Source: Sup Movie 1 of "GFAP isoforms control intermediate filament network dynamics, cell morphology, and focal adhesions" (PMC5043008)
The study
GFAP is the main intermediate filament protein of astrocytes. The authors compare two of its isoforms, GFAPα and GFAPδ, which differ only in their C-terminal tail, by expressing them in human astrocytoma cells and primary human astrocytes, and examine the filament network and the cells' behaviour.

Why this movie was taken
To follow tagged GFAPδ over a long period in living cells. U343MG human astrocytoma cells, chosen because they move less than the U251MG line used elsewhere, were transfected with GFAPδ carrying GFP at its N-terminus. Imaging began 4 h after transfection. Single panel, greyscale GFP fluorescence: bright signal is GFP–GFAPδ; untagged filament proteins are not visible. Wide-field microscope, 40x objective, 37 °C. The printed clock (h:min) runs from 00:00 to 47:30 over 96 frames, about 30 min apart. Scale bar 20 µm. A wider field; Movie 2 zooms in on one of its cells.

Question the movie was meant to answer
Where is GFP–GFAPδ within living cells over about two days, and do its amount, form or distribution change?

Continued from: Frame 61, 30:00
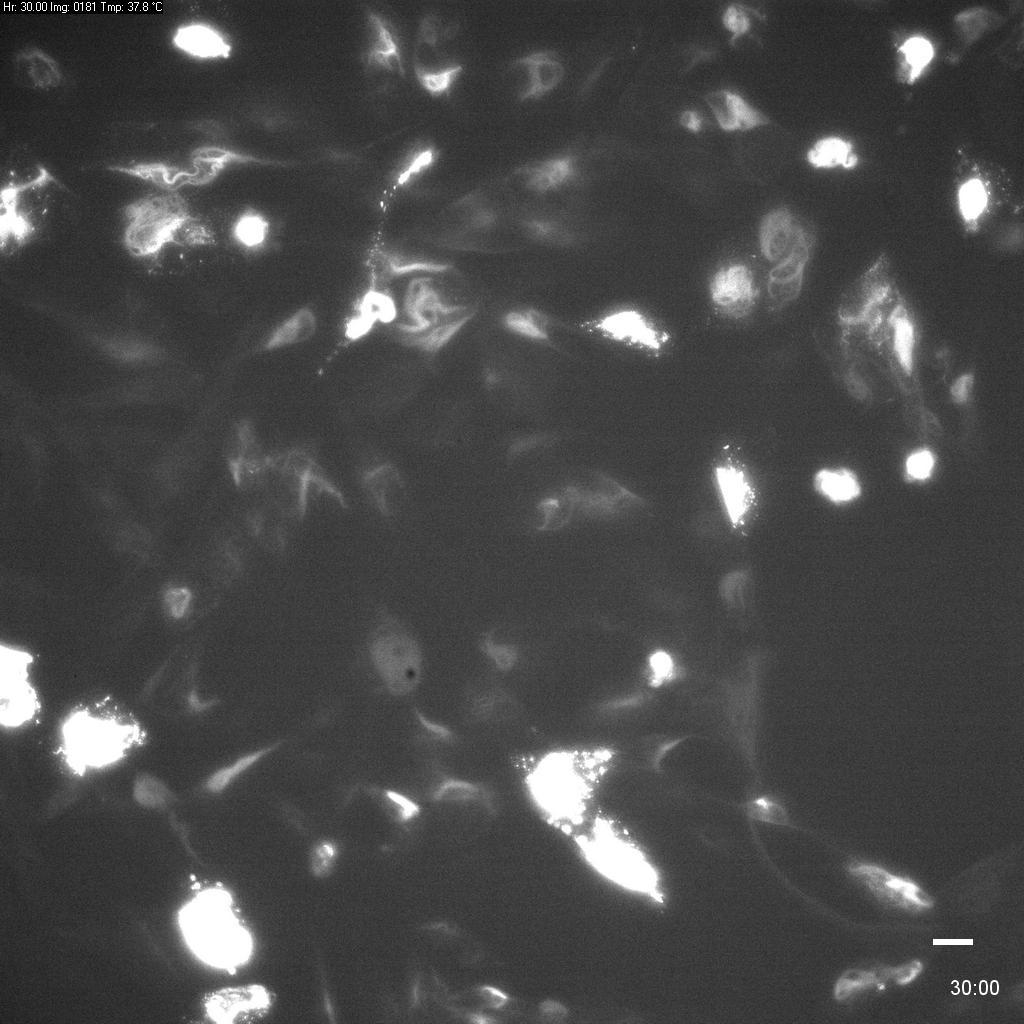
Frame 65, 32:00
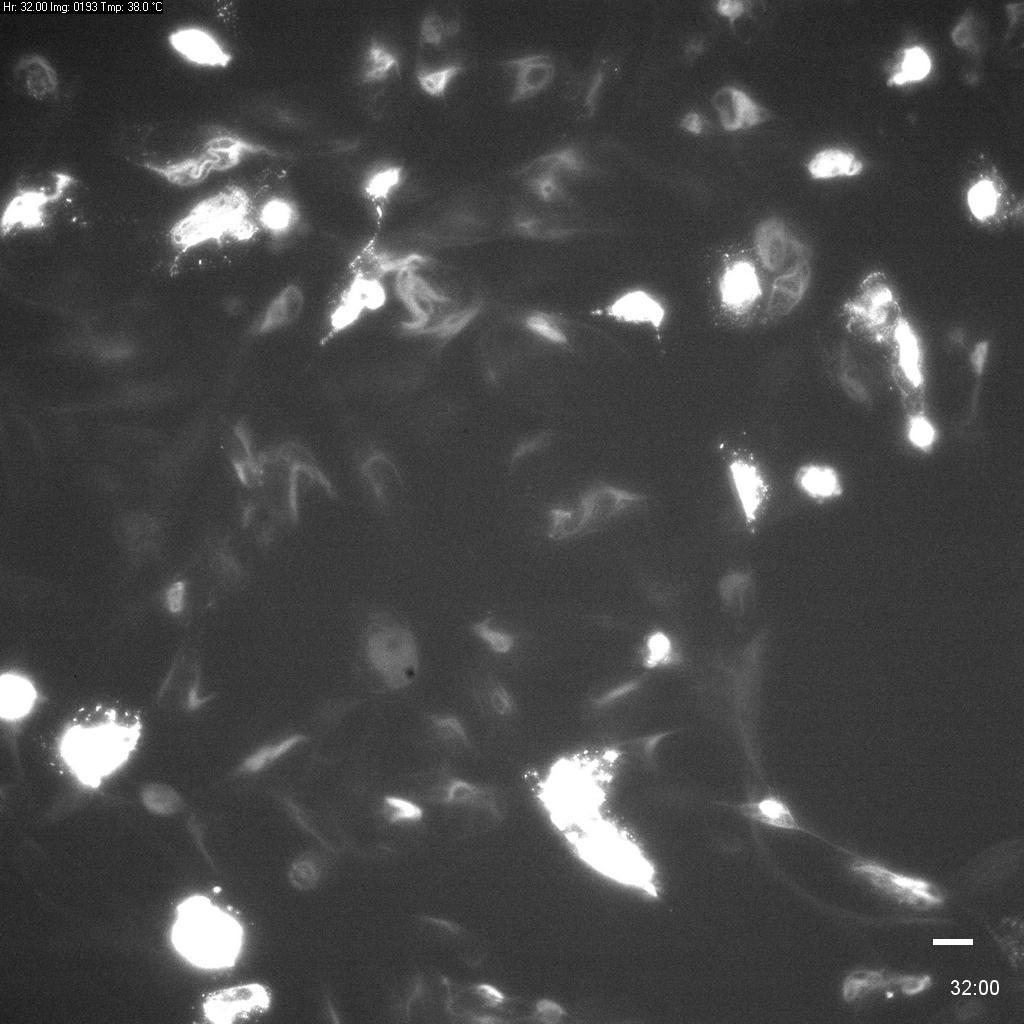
Late expressers now load GFP–GFAPδ faster than their networks contract. In the rounded cell beside the right-hand looped cage, the mottled perinuclear signal roughly triples between 28:00 and 30:30 and saturates by 31:00, with puncta ringing it by 32:00, yet it keeps a similar footprint of about 250–340 µm². It therefore fills in rather than shrinks, and filaments may still lie hidden inside. Its dimmer neighbour keeps an open cage. The upper-left mesh likewise brightens and gains puncta but still shows strands.

Clear condensation occurs where puncta disappear. The mid-field wedge becomes smoother as most of its surrounding puncta vanish, probably by joining it. The two lower-centre masses take up the particles between them until they touch around 32:00 and look like one crescent, although they remain two cells. The former ring's particle-filled process shortens to a compact body, still linked to the cell by a beaded file.

The late right-hand mesh stays tangled while its spindle-shaped neighbour saturates, and the wavy upper-left bundles shorten further. Meanwhile, a dim mid-field cell resolves haze into arching strands, so filament incorporation continues. The left-edge cell rounds into a sphere by 32:00, probably as a whole. The earlier upper-left sphere remains undivided, making ordinary mitosis less likely there.

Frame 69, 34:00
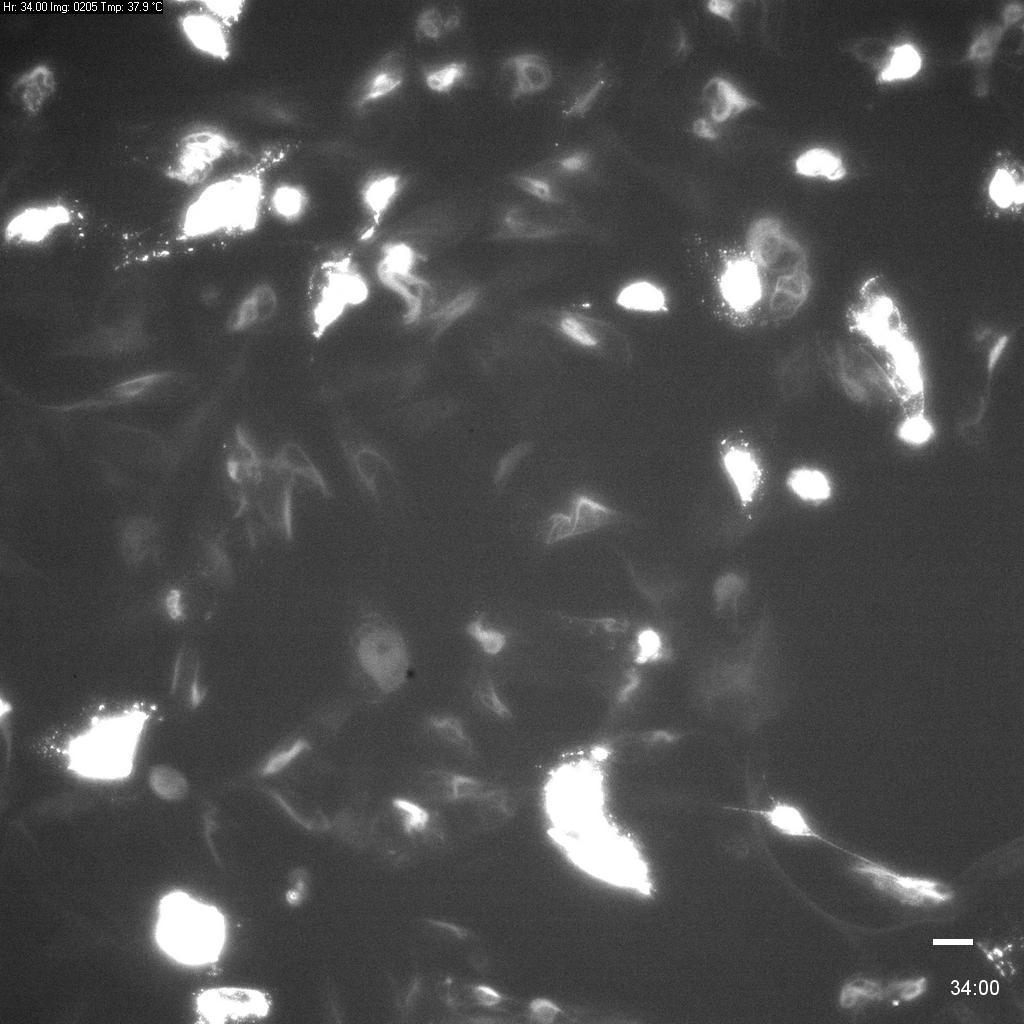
The upper-left mesh fills with GFP–GFAPδ until its strands can no longer be told apart, mostly by 33:30. Its footprint stays about the same, so this is accumulation and possibly fusion under saturation rather than clear inward collapse. Puncta extend farther from it in two trails, probably along cell processes, so particles persist at the periphery as new assemblies or fragments left behind.

Other networks do contract. The neighbouring wavy bundles fold into a compact coil, while the mesh beside the double-bodied cell, the former perinuclear ring, gathers first at one end: a bright knob appears by 33:00, still joined to curved strands. Collapse can thus begin locally. The beaded file leading to the double-bodied cell also breaks up, its particles merging into a few elongated pieces and the bodies at either end.

A small dim lower-left cell switches from a ring to a paired body within the first half hour, but it had already been paired at 30:00. This is a rounded cell changing shape, perhaps by blebbing, rather than a network collapsing.

Farther left, haze resolves into a fine, tapered strand array by 34:00, so dim cells still incorporate GFP–GFAPδ into filaments. The open cage beside the punctate mass also persists.

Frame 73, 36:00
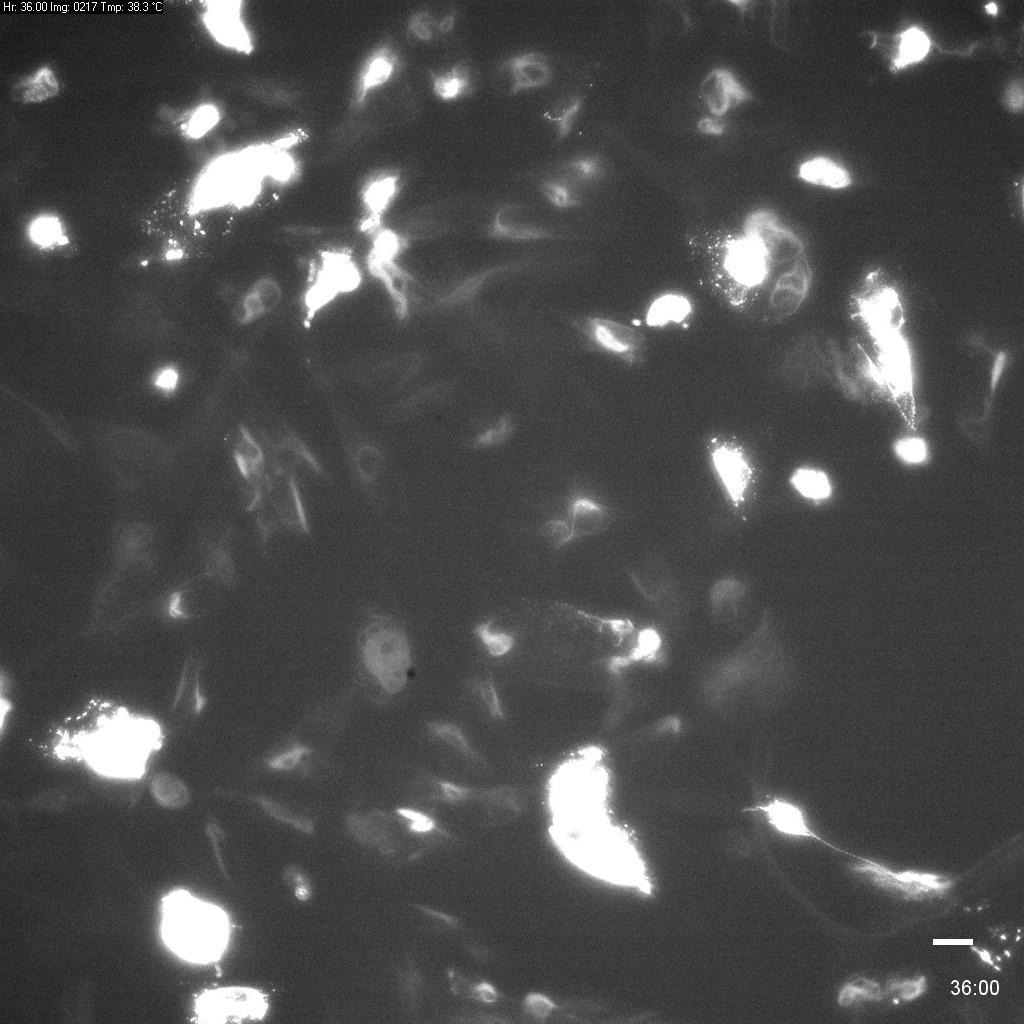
Compaction now also reaches a cell with little GFP–GFAPδ, so dose alone cannot set its timing. The fine, tapered strand array I cited as a low-dose network stays extended until 35:00, shortens by 35:30 and is a small bright sphere at 36:00. Its brightening probably reflects concentration of existing protein more than new synthesis. Such speed suggests that the whole cell rounded up, carrying its filaments inward. The punctate cell near the left edge also becomes a sphere in the last half hour.

Above the large upper-left mass, a mesh tightens by 35:30 into a solid body, then gains faint rounded lobes beside it at 36:00. These could be blebs of a dying cell, though no death marker is present.

Puncta can also increase beside an established mass: the left-hand bright cell develops a broad cloud of them as its main body shifts away, perhaps through fragmentation or exposure of particles previously hidden by glare. The open cage beside the right-hand punctate mass persists.

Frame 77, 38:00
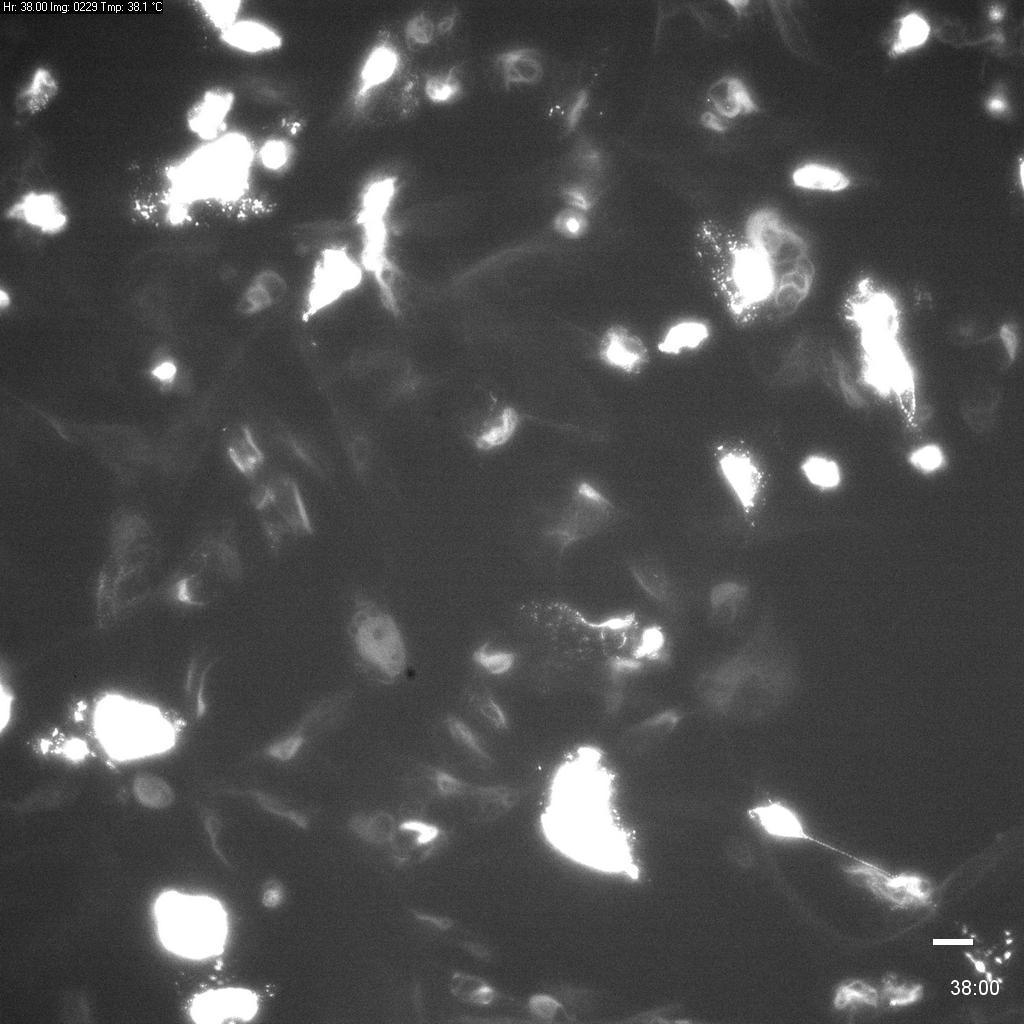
GFP–GFAPδ particles behave differently from cell to cell: they gather in some and multiply in others. In the left-hand bright cell, the broad puncta cloud resolves by 37:30–38:00 into fewer, larger clumps beside a smoother main body. This suggests that particles merge locally, so fragmentation or lifted glare alone no longer explains that cloud well. Around the large upper-left mass, the two trails shorten into a band close to it, perhaps as the processes retract. The sphere that reappears beside it at 37:30 is the neighbour that rounded up by 30:00, which the mass overlapped from 36:00; it is still undivided.

Beside the lower-centre double mass, a single beaded thread gives way to puncta scattered through faint haze, consistent with new assembly or thread breakup.

Three dim cells also reorganise. At upper centre, a crescent rounds up within an hour, leaving by 37:00 one compact spot in a faint round cell, pressed against a neighbour that keeps a small ring. In mid-field, one cell turns a crescent within haze into a mottled, punctate mass, mostly after 37:00, and another thickens its strands into a curved bundle. The right-hand open cage still persists beside its punctate neighbour, so collapse remains cell-specific.

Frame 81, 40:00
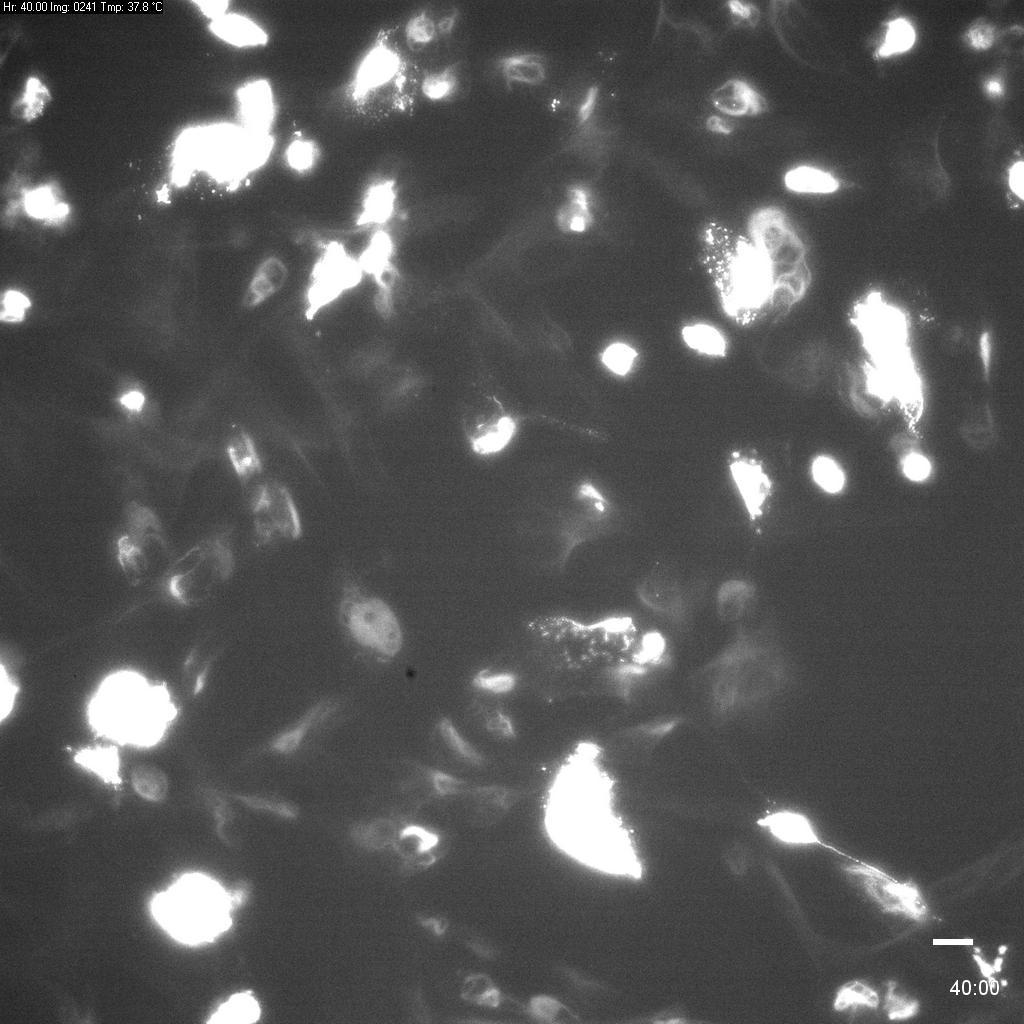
Condensed GFP–GFAPδ is now absorbing its satellite particles in several cells. The large upper-left mass draws in its band of puncta until few remain by 40:00. The clumps beside the left-hand bright cell consolidate into one compact body, mostly by 39:30, supporting the local merging I inferred. That cell's main body also becomes rounder with a scalloped edge, so blebbing or whole-cell shrinkage could contribute.

The mid-field mottled mass becomes smooth between 39:00 and 39:30, a sudden last step that suggests the cell contracts around protein already gathered. Near the upper-left mass, the bright knob and the compact body at the end of the former ring's process move apart by 38:30–39:00. They were separate before they abutted at 36:00, so nothing has fragmented.

A dim network also collapses: in a left-hand cell a fine, speckled mesh, still spread at 38:00, gathers within half an hour into a bright mass beside a nucleus-like dark space. Its neighbour meanwhile resolves curved strands from haze, still loading filaments.

Particle formation continues elsewhere. Puncta beside the lower-centre double mass enlarge and brighten, and the long-condensed cell near the top carries a puncta cloud, perhaps from ongoing synthesis. The right-hand open cage persists.

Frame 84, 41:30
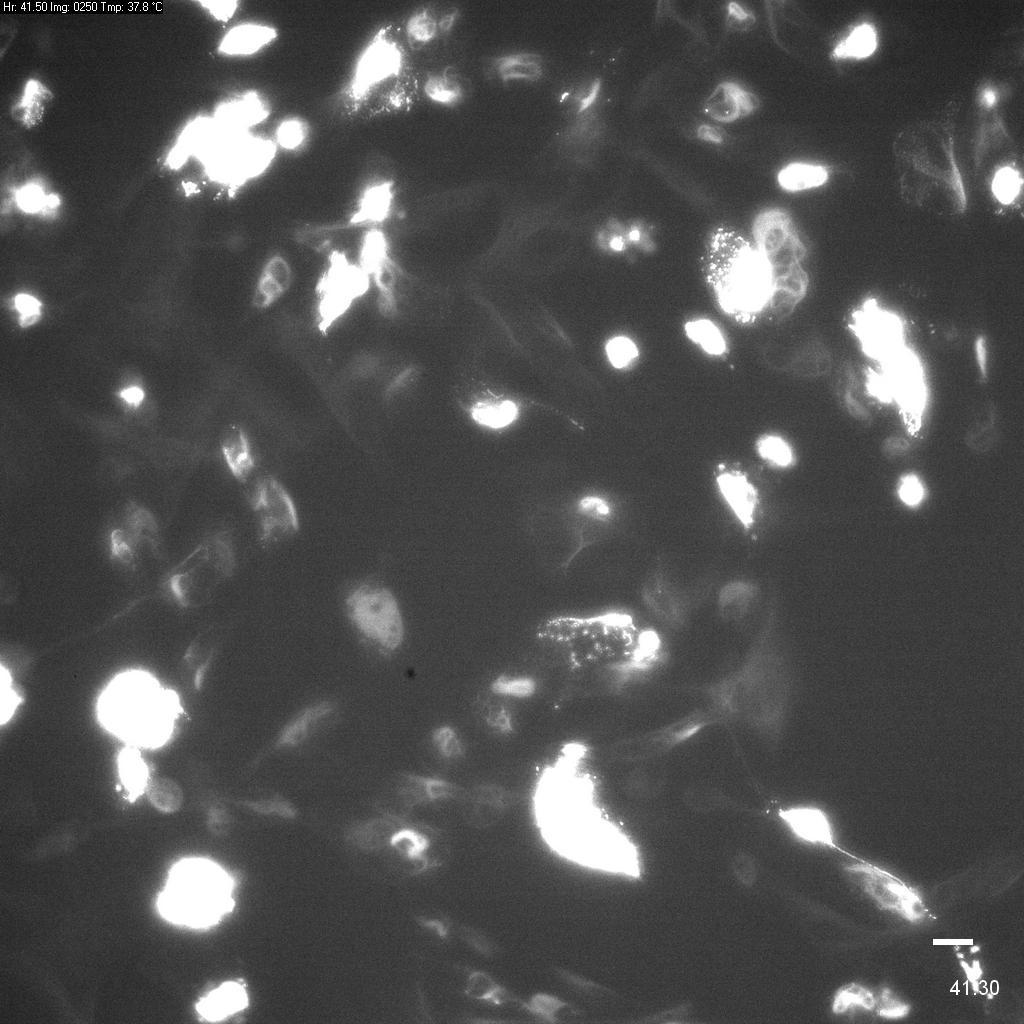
Cells with dim GFP–GFAPδ still build extended networks this late. Beside the rounded cell at the upper right edge, a faint curved strand, visible by 40:00, strengthens and becomes a thick bundle with a broad, fine, speckled mesh by 41:30. New synthesis filling an existing scaffold would explain this, although the cell flattening or coming into focus could contribute. Below the mid-field masses, a dim spindle-shaped cell also strengthens a short bundle, again without obvious puncta.

At upper centre, the small ring cell pressed against the round cell with a compact spot now condenses too. The two overlap as one bright patch at 40:30, then lie side by side at 41:00 with one spot each, among faint lobes at 41:30. Because both cells were visible before, this is a second cell reaching the same end state rather than one cell dividing. The lobes look like blebs, so contraction or failing health may accompany the condensation.

Condensed cells mostly rearrange rather than disperse: the large upper-left mass becomes more lobed, and puncta beside the lower-centre double mass form larger clumps. The right-hand open cage persists.

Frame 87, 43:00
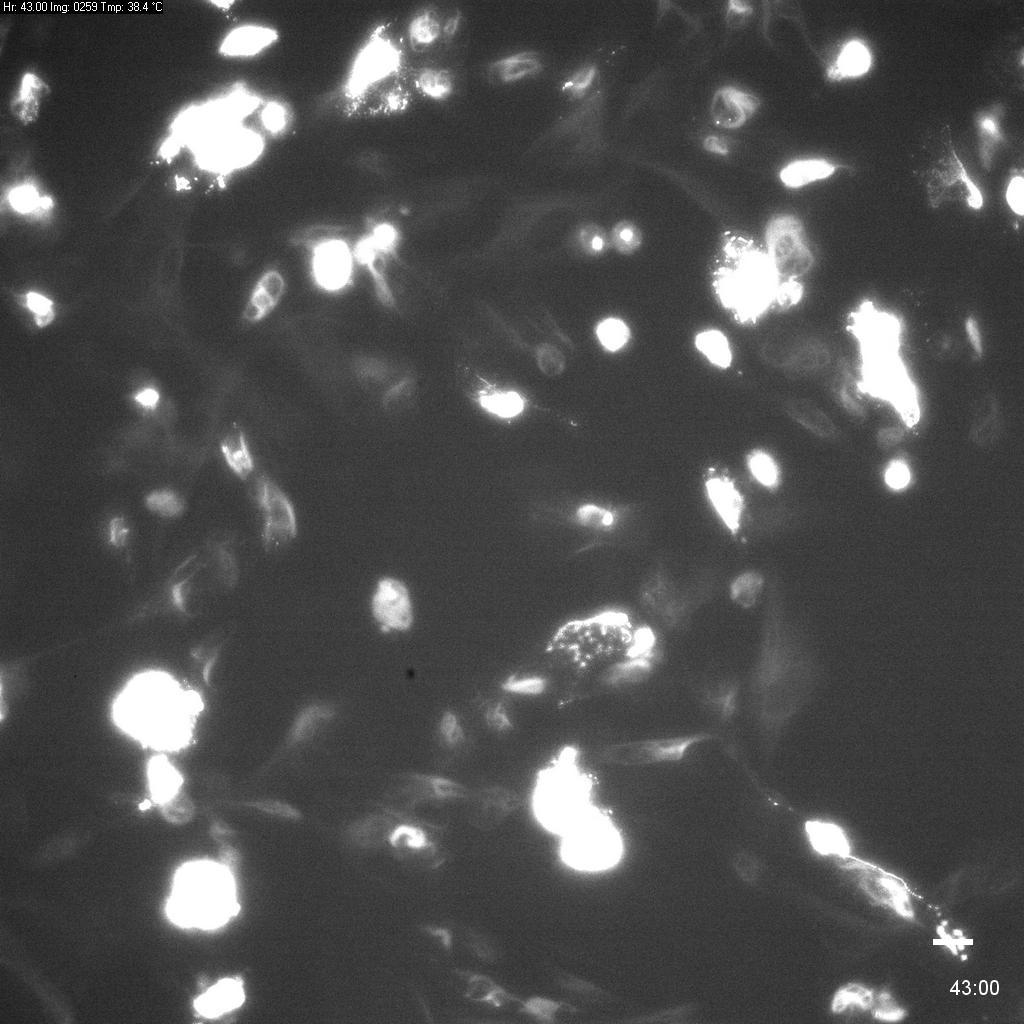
The GFP–GFAPδ networks that had stayed extended are now contracting too. The right-hand open cage consists of two stacked parts, probably two neighbouring cells. Its lower loops collapse within the last half hour into a small bright knob, while the upper ring stays open, so part of what I cited as stable was only delayed. The newly loaded mesh near the upper right edge stays broad until 42:30, then draws toward its thick bundle, which ends in a dense knob. The cell is dim, so this again argues that dose alone does not set the timing.

Whole cells also contract. The body at the end of the former perinuclear ring's process draws in until it touches the main mass at 42:30, and by 43:00 a single smooth sphere remains, so the cell probably retracted the process and rounded up. In the lower-centre crescent, a notch reappears between the two original cells as the lower one rounds. A mid-field cell whose even signal filled a nucleus-like oval, with a nucleolus-like dark spot, shrinks to about half its area between 41:30 and 42:30 and becomes brighter.

The two upper-centre neighbours separate into similar-sized round bodies, each keeping one compact spot.

